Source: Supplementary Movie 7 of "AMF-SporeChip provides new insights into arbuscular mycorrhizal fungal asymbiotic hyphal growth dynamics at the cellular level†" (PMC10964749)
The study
The authors built a transparent PDMS microfluidic device that traps spores of arbuscular mycorrhizal fungi and confines their hyphae to a shallow layer (channel height about 10 µm in the investigation zone). They film spores and asymbiotic hyphae, that is, hyphae growing without a host plant, in liquid medium without sucrose.

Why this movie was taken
It is part of the description of how hyphae explore space and behave when other hyphae are nearby. The strain is Rhizophagus irregularis MUCL 43194. It is a single-panel phase contrast movie with no fluorescent marker or dye; the authors read phase-bright material inside hyphae as cellular contents. Images were taken every 20 min for 21 h. The clock is hh:mm:ss; scale bar 100 µm.

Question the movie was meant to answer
How do the hyphal tips grow over time, in what direction and at what pace, and how do hyphae in the same field behave in relation to one another?

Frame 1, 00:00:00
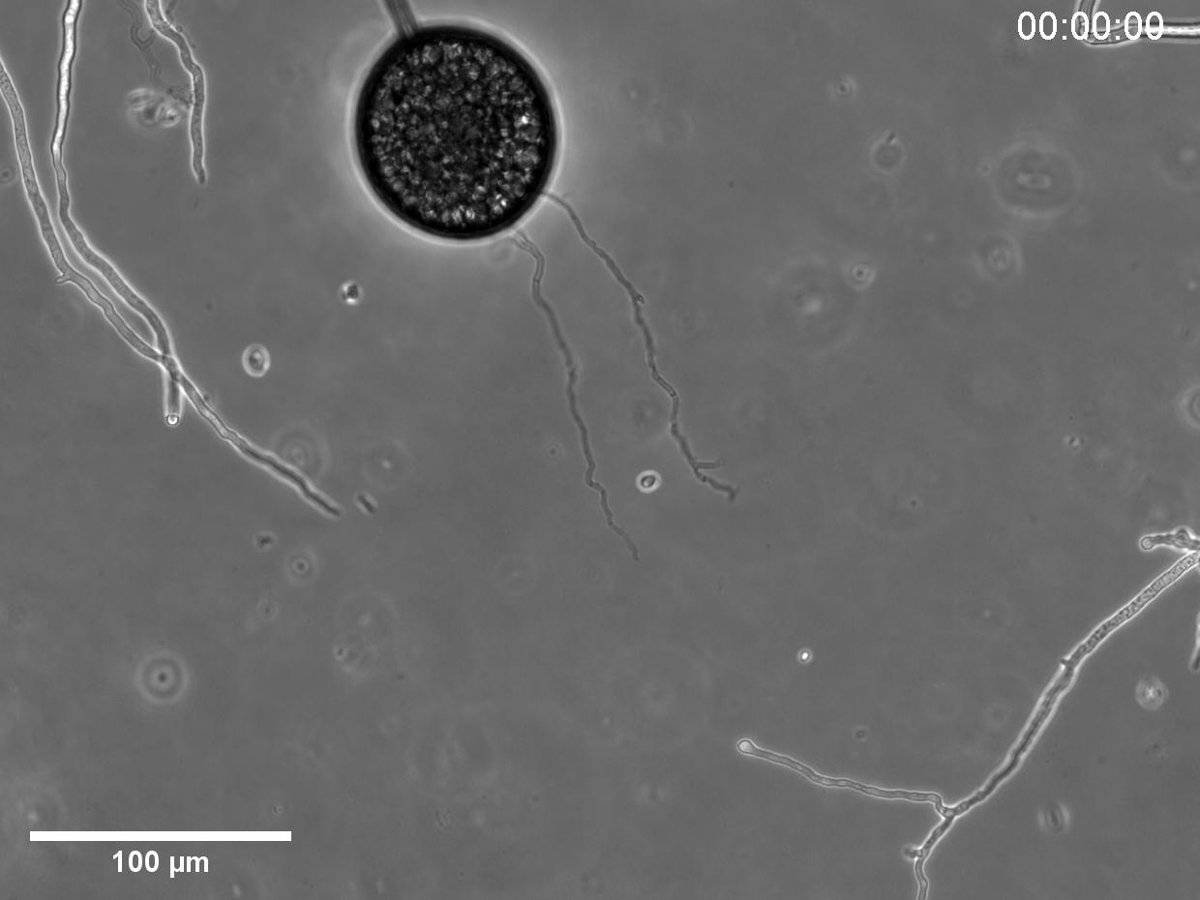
This is a single living fungus, or several neighbouring ones, running on stored food. A *Rhizophagus irregularis* spore, about 75 µm across, has a thick wall and is packed with granular reserves. Its stalk-like subtending hypha leaves at one side. In this species those reserves are known to be largely lipid, and because the fungus cannot make its own fatty acids, growth without a host draws down a finite budget. Hyphae are largely aseptate tubes: turgor and vesicle delivery extend the wall only at the tip, while cytoplasm, nuclei and lipid stream forward from behind. The shallow channel holds this growth nearly flat, so the movie can test pace, direction, branching and whether hyphae that meet fuse, avoid or ignore each other.

At the start, the network is already established. Two thin, wavy, low-contrast hyphae reach away from the spore, though whether they germinated from it or pass beneath it is unclear. Thicker hyphae, roughly 5 µm wide, enter from outside the field. Two of these cross or touch beside a short, blunt-ended stub, and one continues toward open medium; contact alone does not show fusion. Across the field, a hypha with granular contents has branched, and its side branch ends in a rounded tip. One frame cannot show which tips are growing.

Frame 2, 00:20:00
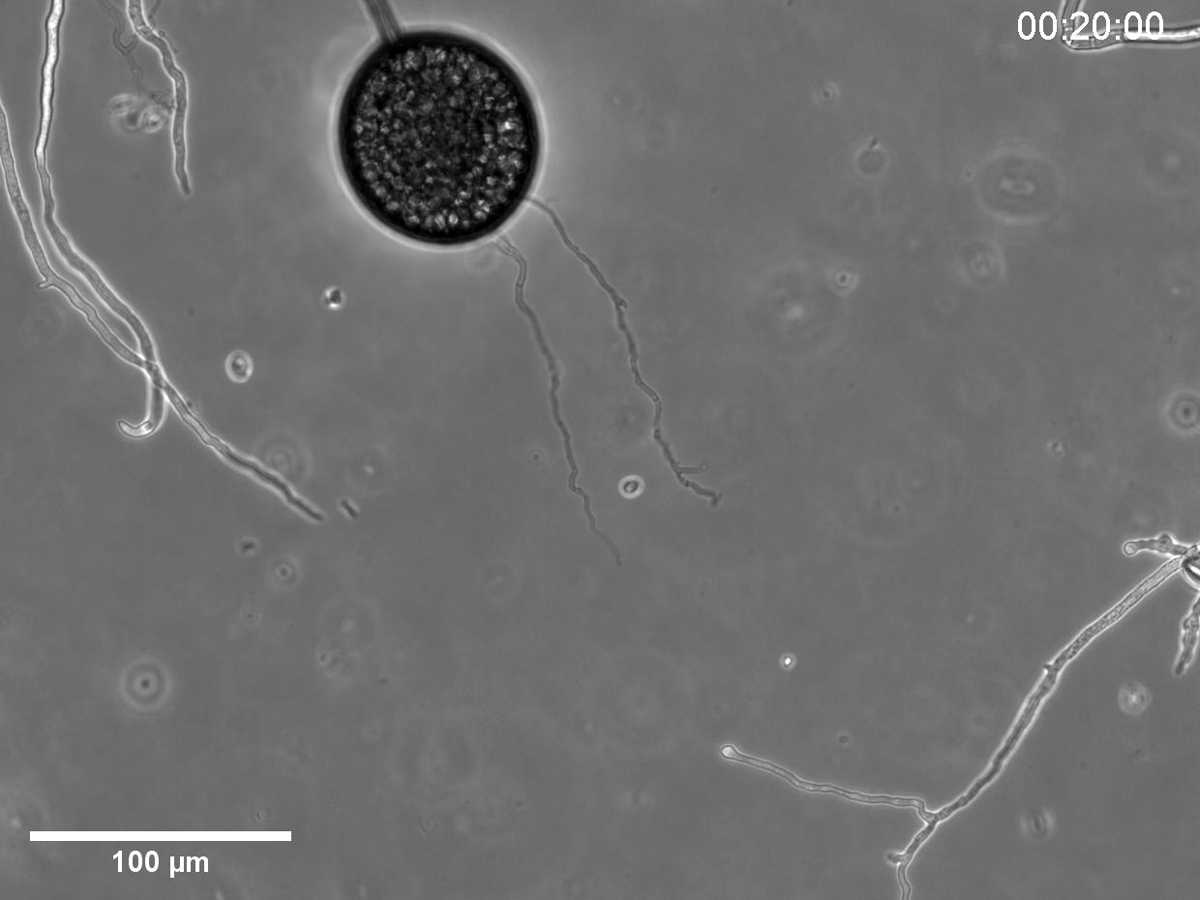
The short stub beside the crossing is a living, growing apex: it lengthened by roughly 12–15 µm in 20 min (about 0.6–0.75 µm/min) while turning sharply into a hook, away from the hypha that runs on into open medium. The older part of the stub kept its place relative to the crossing, so the new wall was added at the tip. The turn probably means the site of vesicle delivery shifted within the apex. The earlier bright spot at its end may have been the tip pointing up or down before it bent along the channel floor or ceiling. Phase-bright contents fill the new hook, consistent with cytoplasm moving in as it extends.

Allowing for a uniform drift of the field, the long hypha beside it, the thin hyphae near the spore and the distant side branch show no clear extension; the tip above may have gained a couple of micrometres. Growth is thus concentrated in few apices. The turn alone does not show avoidance.

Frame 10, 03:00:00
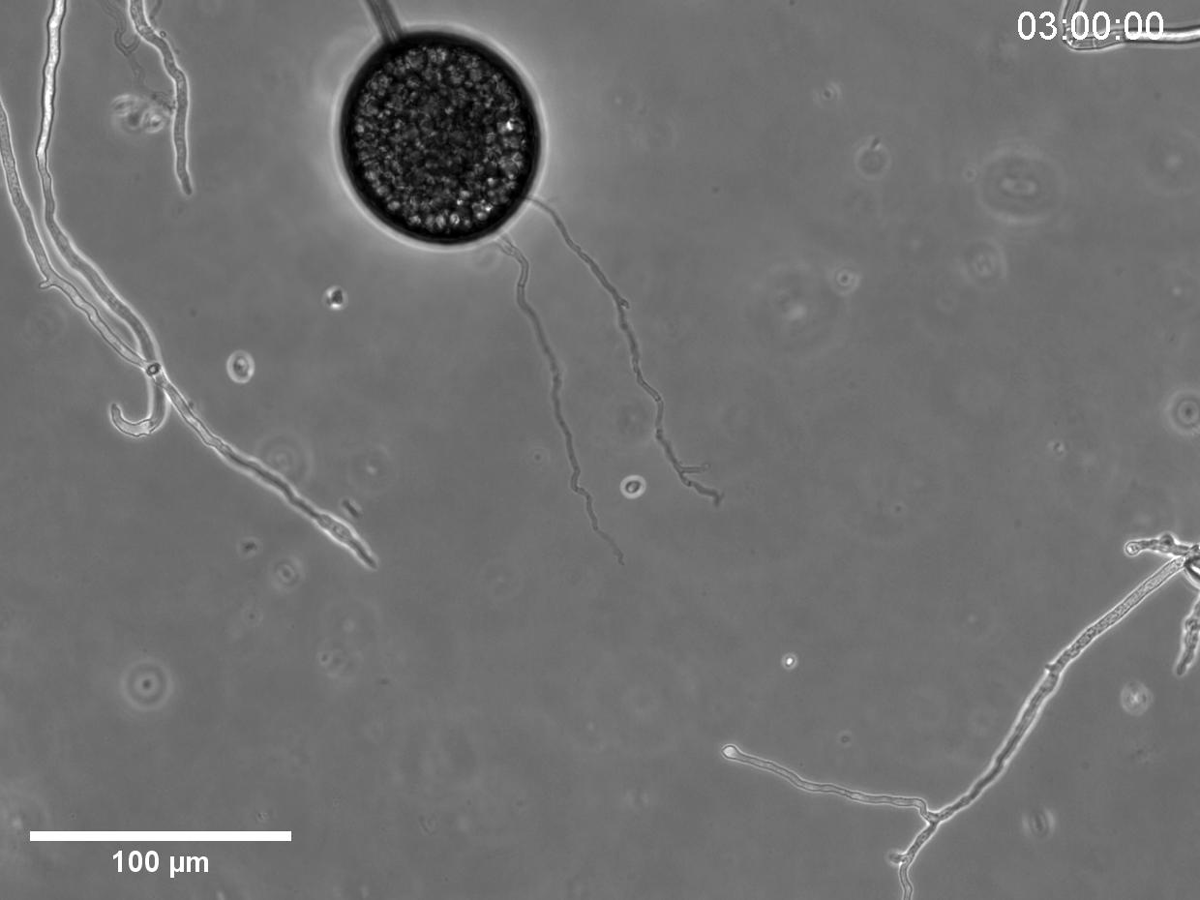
The fungus has switched its growth from one apex to another. The hooked tip added about 8–9 µm more, curling back on itself, and had stopped by 01:00. The long hypha running into open medium then stayed essentially still until 01:40, so its earlier lack of extension was a pause, not death. By 02:20 its end had begun to swell and move forward, and by 03:00 it had gained about 27 µm along its old heading, at roughly 0.35 µm/min while swelling and 0.5 µm/min in the last 20 min.

The swelling stayed where growth restarted while a narrower tip ran on ahead. Probably wall was first laid over a wide area of the apex before secretion refocused at a point. Whether the two tips compete for the same supply is unknown.

A small oval structure appeared at the crossing by 00:40 and persisted without lengthening. It could be a branch initial seen end-on or a local wall thickening; it does not demonstrate fusion. The outer wall of the hook's bend also became slightly bumpy by about 02:20, so some wall may still be laid down behind the stalled tip. The other visible tips did not measurably extend.

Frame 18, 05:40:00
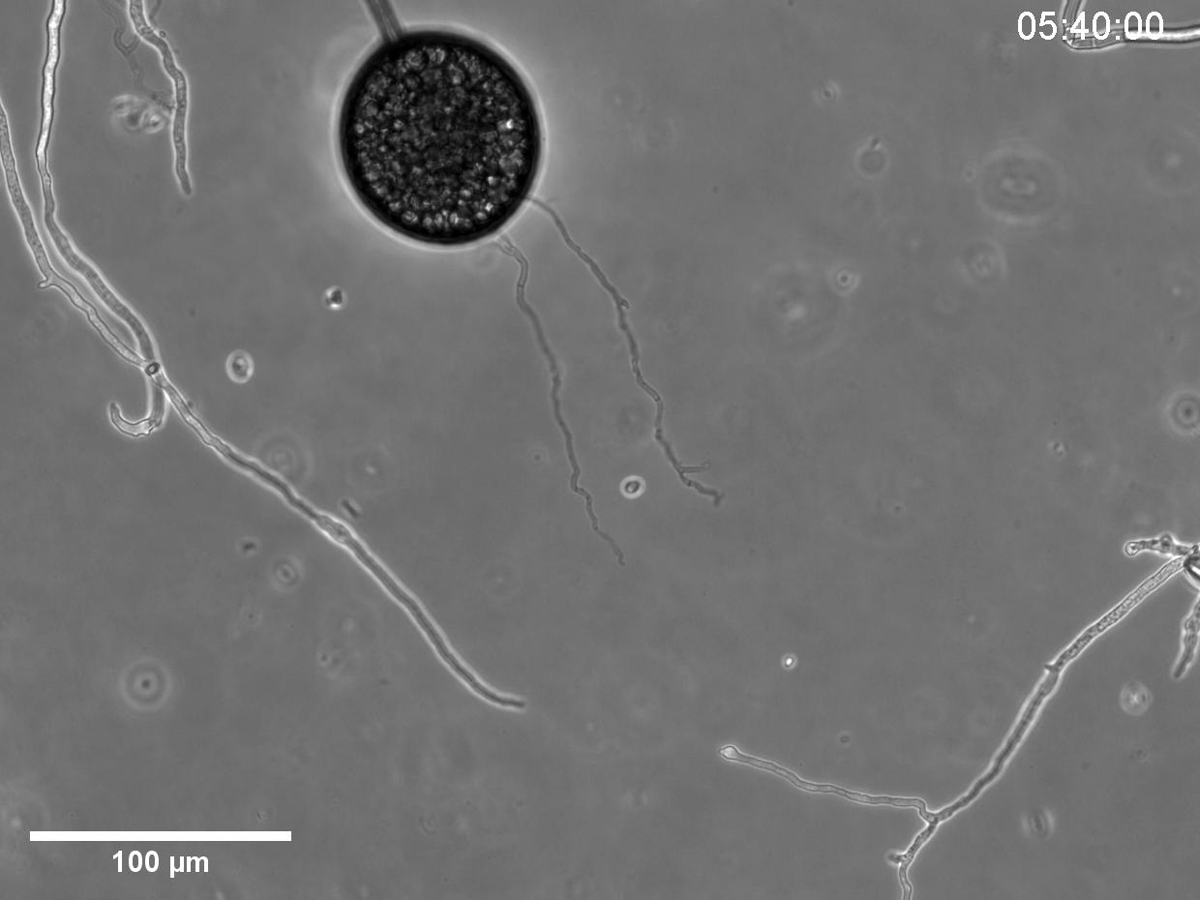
The restarted hypha is the only apex growing fast, and it held a steady pace before slowing as it turned. It ran almost straight at about 0.6–0.7 µm/min until 04:40, then added only about 15 µm in the last hour (near 0.25–0.3 µm/min). In all it gained roughly 80 µm. The swelling stayed where growth restarted, as expected if older wall is set and extension is confined to the tip. The new tube kept an even width, suggesting secretion stayed tightly focused.

From 04:40 the apex swung from its oblique heading to nearly level, roughly toward the distant side branch, about 80 µm away. At about 05:00–05:20 that branch's rounded tip, unchanged until then, pushed out a small point of under 1 µm on the side facing the turning hypha. The near-coincidence fits sensing between the two apices, but one turn and so small a point could be chance. Vesicle delivery probably shifted to one flank of the long hypha; falling supply or contact with the channel floor or ceiling could also contribute. The hook's tip, the thin hyphae near the spore and the oval structure at the crossing did not measurably extend.

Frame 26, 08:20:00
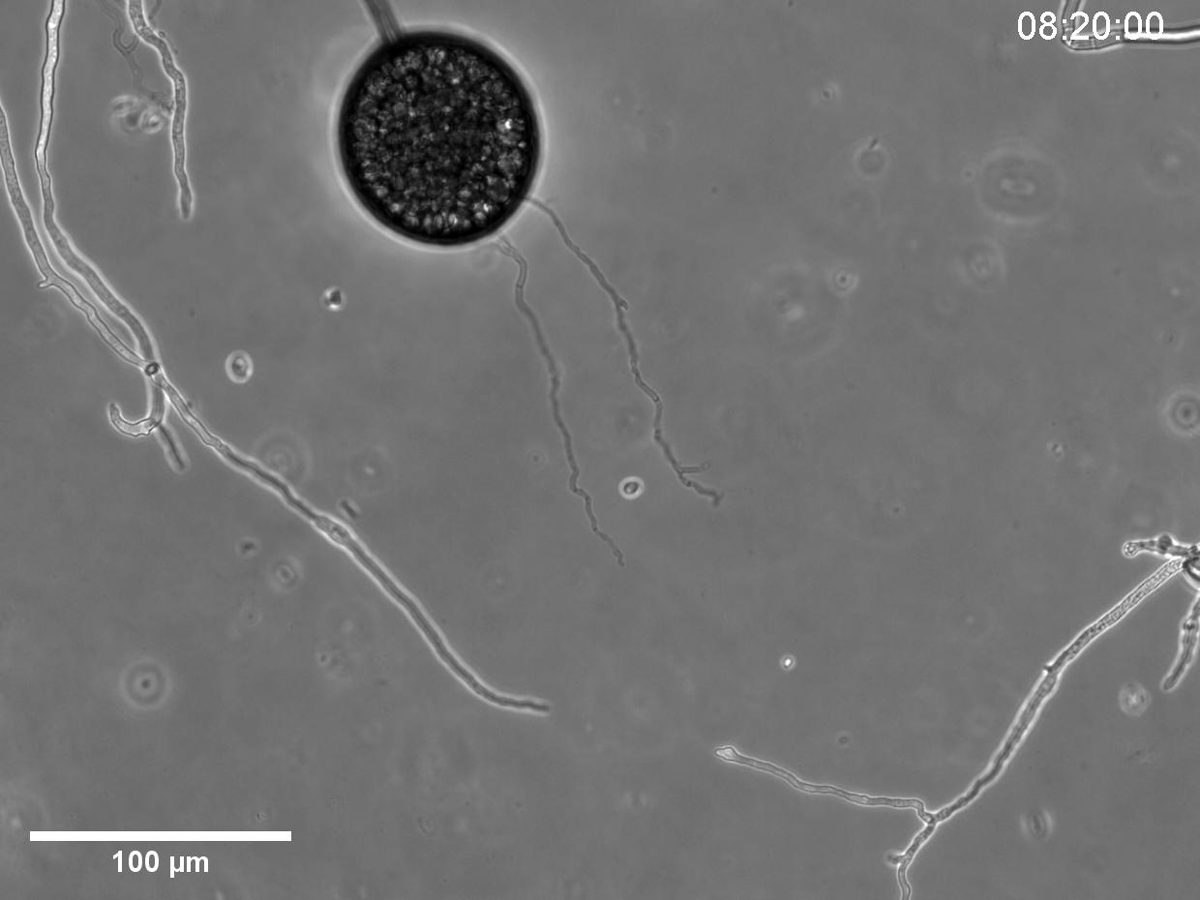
Faster growth has moved to new apices again. The long hypha added about 10 µm and halted by 06:40, soon after its turn, with roughly 65 µm still separating it from the distant side branch. That branch's new point crept on by about 1 µm, far too slowly to close the gap. From about 06:20 a bud showed on the outer side of the hook's bend, behind the stalled apex, and by 07:00 it was a lateral branch. It reached about 19 µm by 08:00, averaging roughly 0.2–0.3 µm/min, then barely advanced. The fungus therefore bypassed the curled tip by establishing a new secretion site behind it, restoring roughly the stub's original course.

The separate hypha nearer the spore, unchanged until about 07:20, then gained some 8–9 µm straight ahead, fastest at the end. A short tip at the far edge also extended by about 5 µm.

This succession resembles a relay of supply between apices, but the timing alone does not show competition, and the connections lie outside the field. The thin hyphae near the spore stayed inactive, and no new contact or fusion occurred.

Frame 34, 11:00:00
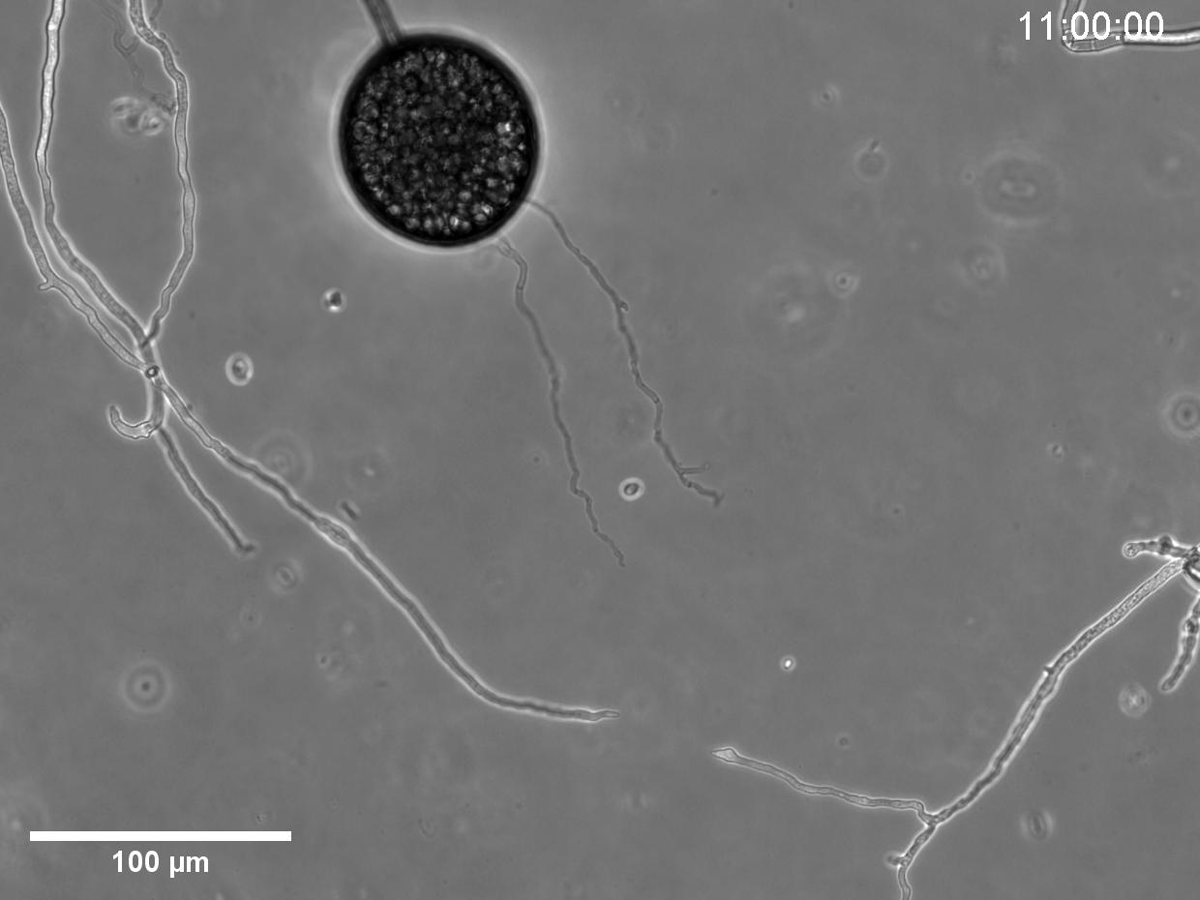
The fungus is now extending three apices, and one has reached another hypha. The hypha nearer the spore sped from about 0.3 to 0.6 µm/min, swung toward the thick hypha by 09:20 while still about 25 µm short of it, slowed, and touched it just behind the crossing by 10:40. It added some 55 µm in all and has not emerged beyond. The bend before contact fits short-range sensing, but chance steering is possible. Anastomosis is known in this species, yet no wall opening or cytoplasmic exchange is resolved here; the tip may simply be stalled or lying over the hypha.

The hook's lateral branch resumed after its near-halt, adding about 40 µm fairly straight before stopping between 10:40 and 11:00. From about 09:40 the long hypha restarted along its old heading, reaching about 0.4 µm/min, and from about 10:40 a narrower tube ran on from its end. Its gap to the distant branch, whose point barely moved, is now about 40 µm. All three grew together around 10:00, which weakens a strict relay: supply can probably support several tips.

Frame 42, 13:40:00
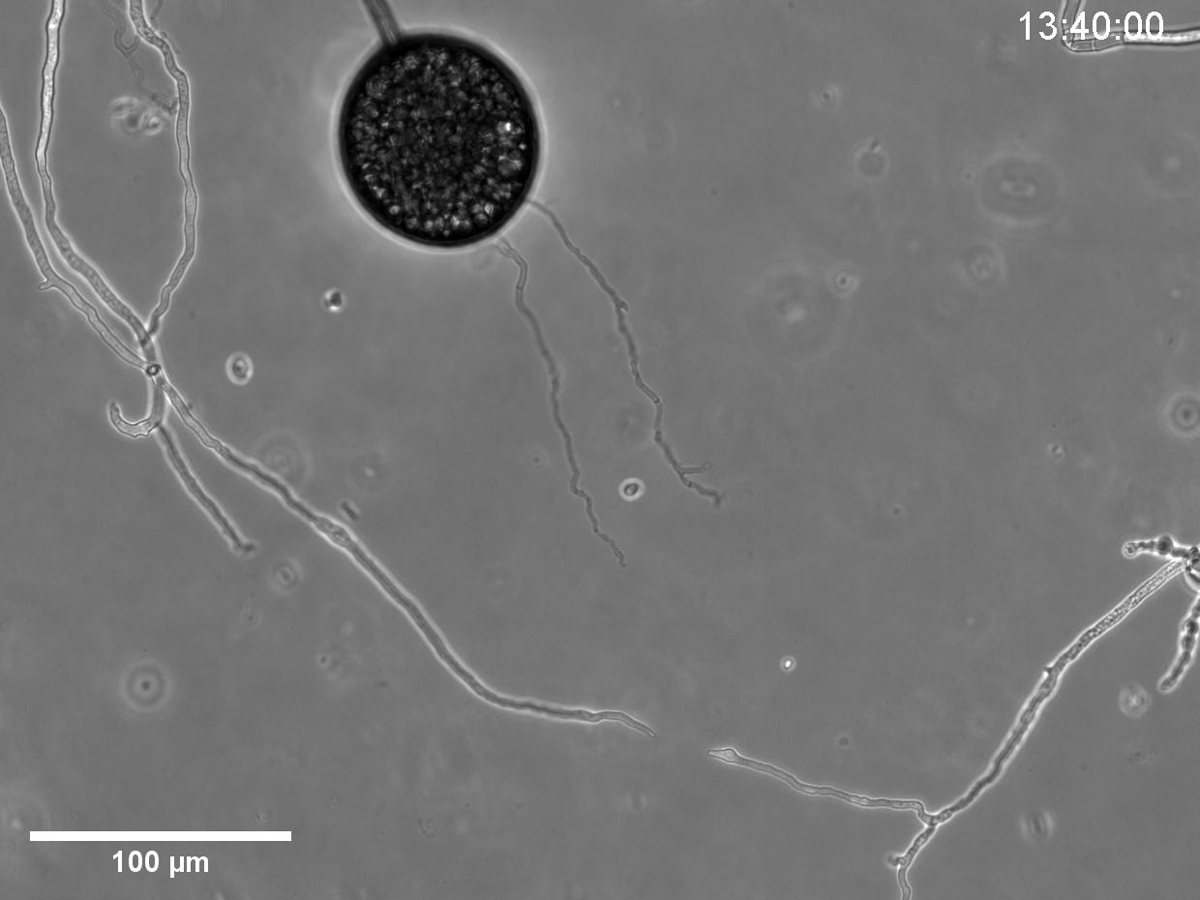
The fungus has now come almost to rest: only the long hypha extended clearly, and it too has stopped. Its apex added about 15 µm, nearly all within the first 40 min (roughly 0.4 µm/min), then stayed in place from about 12:00 to 13:40. The new segment is narrower than the tube behind it and bends off the level course, pointing roughly at the distant side branch, now only about 21 µm away. The branch's point gained just over 1 µm, mostly in that same first hour. The turn makes attraction more plausible than before, but one bend in an apex that has turned before could be chance.

The hook's lateral branch remains stopped. The hypha that reached the thick one has not emerged beyond it, and its tip outline is still visible there, so no opening is resolved. From about 11:20, however, the thick hypha shifted by nearly 1 µm toward the newcomer while the nearby long hypha held still, so the two are probably stuck together rather than merely crossing at different heights. That is adhesion, not proof of fusion. Since separate apices fell quiet together, the fungus need not restart one tip whenever another stops, which further weakens the relay idea.

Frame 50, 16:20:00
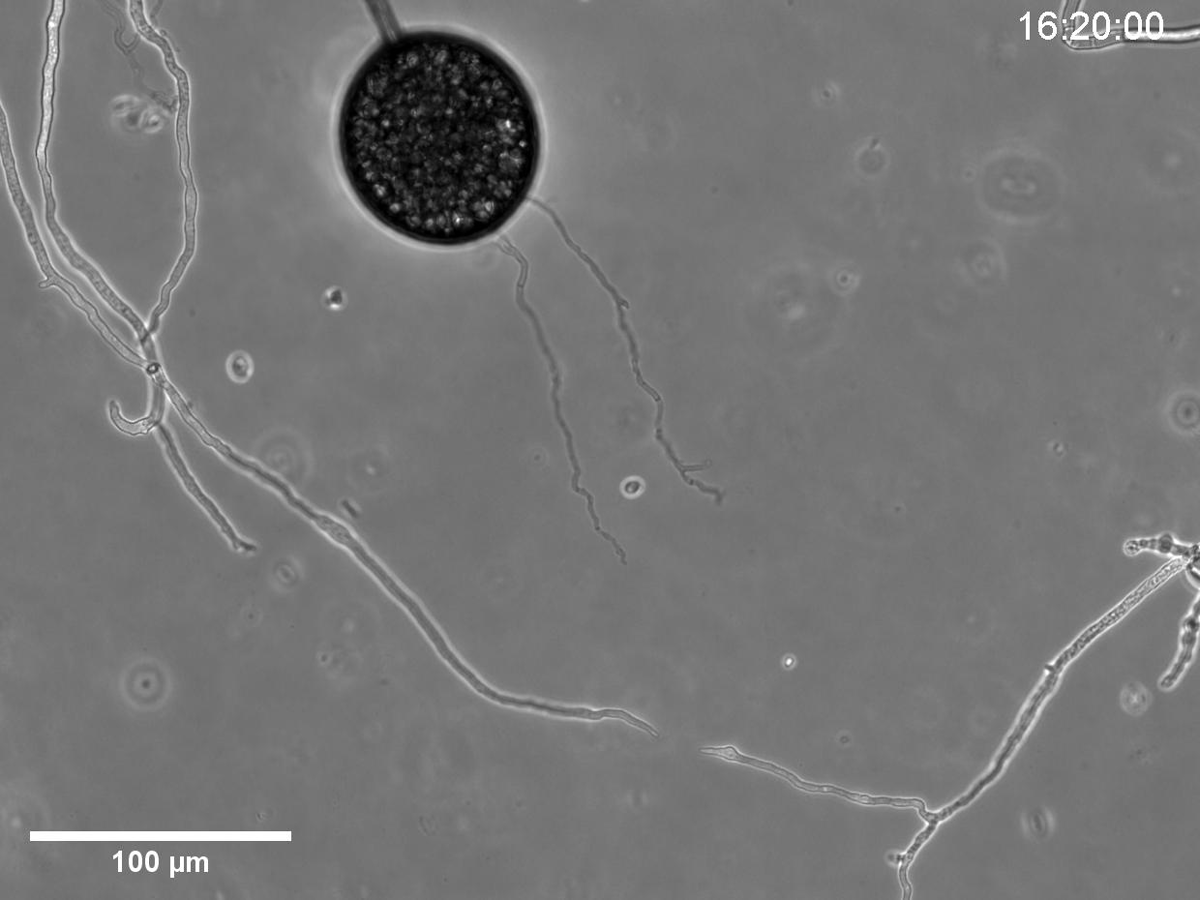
The fungus stays almost at rest, but the distant side branch now extends more than any other tracked tip. Its narrow point advanced about 3 µm, mostly after 14:40, while its base and swollen end stayed in place. Averaged over 2 h 40 min, that is only about 0.02 µm/min, far below the 0.5 µm/min seen in active tips, yet roughly double its pace since the point first appeared near 05:20. The narrow point ahead of a swelling recalls the long hypha's restart, so secretion has probably refocused at the apex, though weakly.

The long hypha gained at most 1–2 µm, leaving a gap of roughly 17 µm. The opposing tips point nearly at each other, which is compatible with mutual sensing, and the branch is the one advancing while the long hypha waits; but it already had this heading.

The hook's lateral branch gained no more than about 1–2 µm, and the thin hyphae near the spore did not measurably extend. The hypha touching the thick one still shows no resolved opening. The spore remains densely filled, so visible exhaustion of its reserves does not explain the quiet, although its link to these hyphae is unproven.

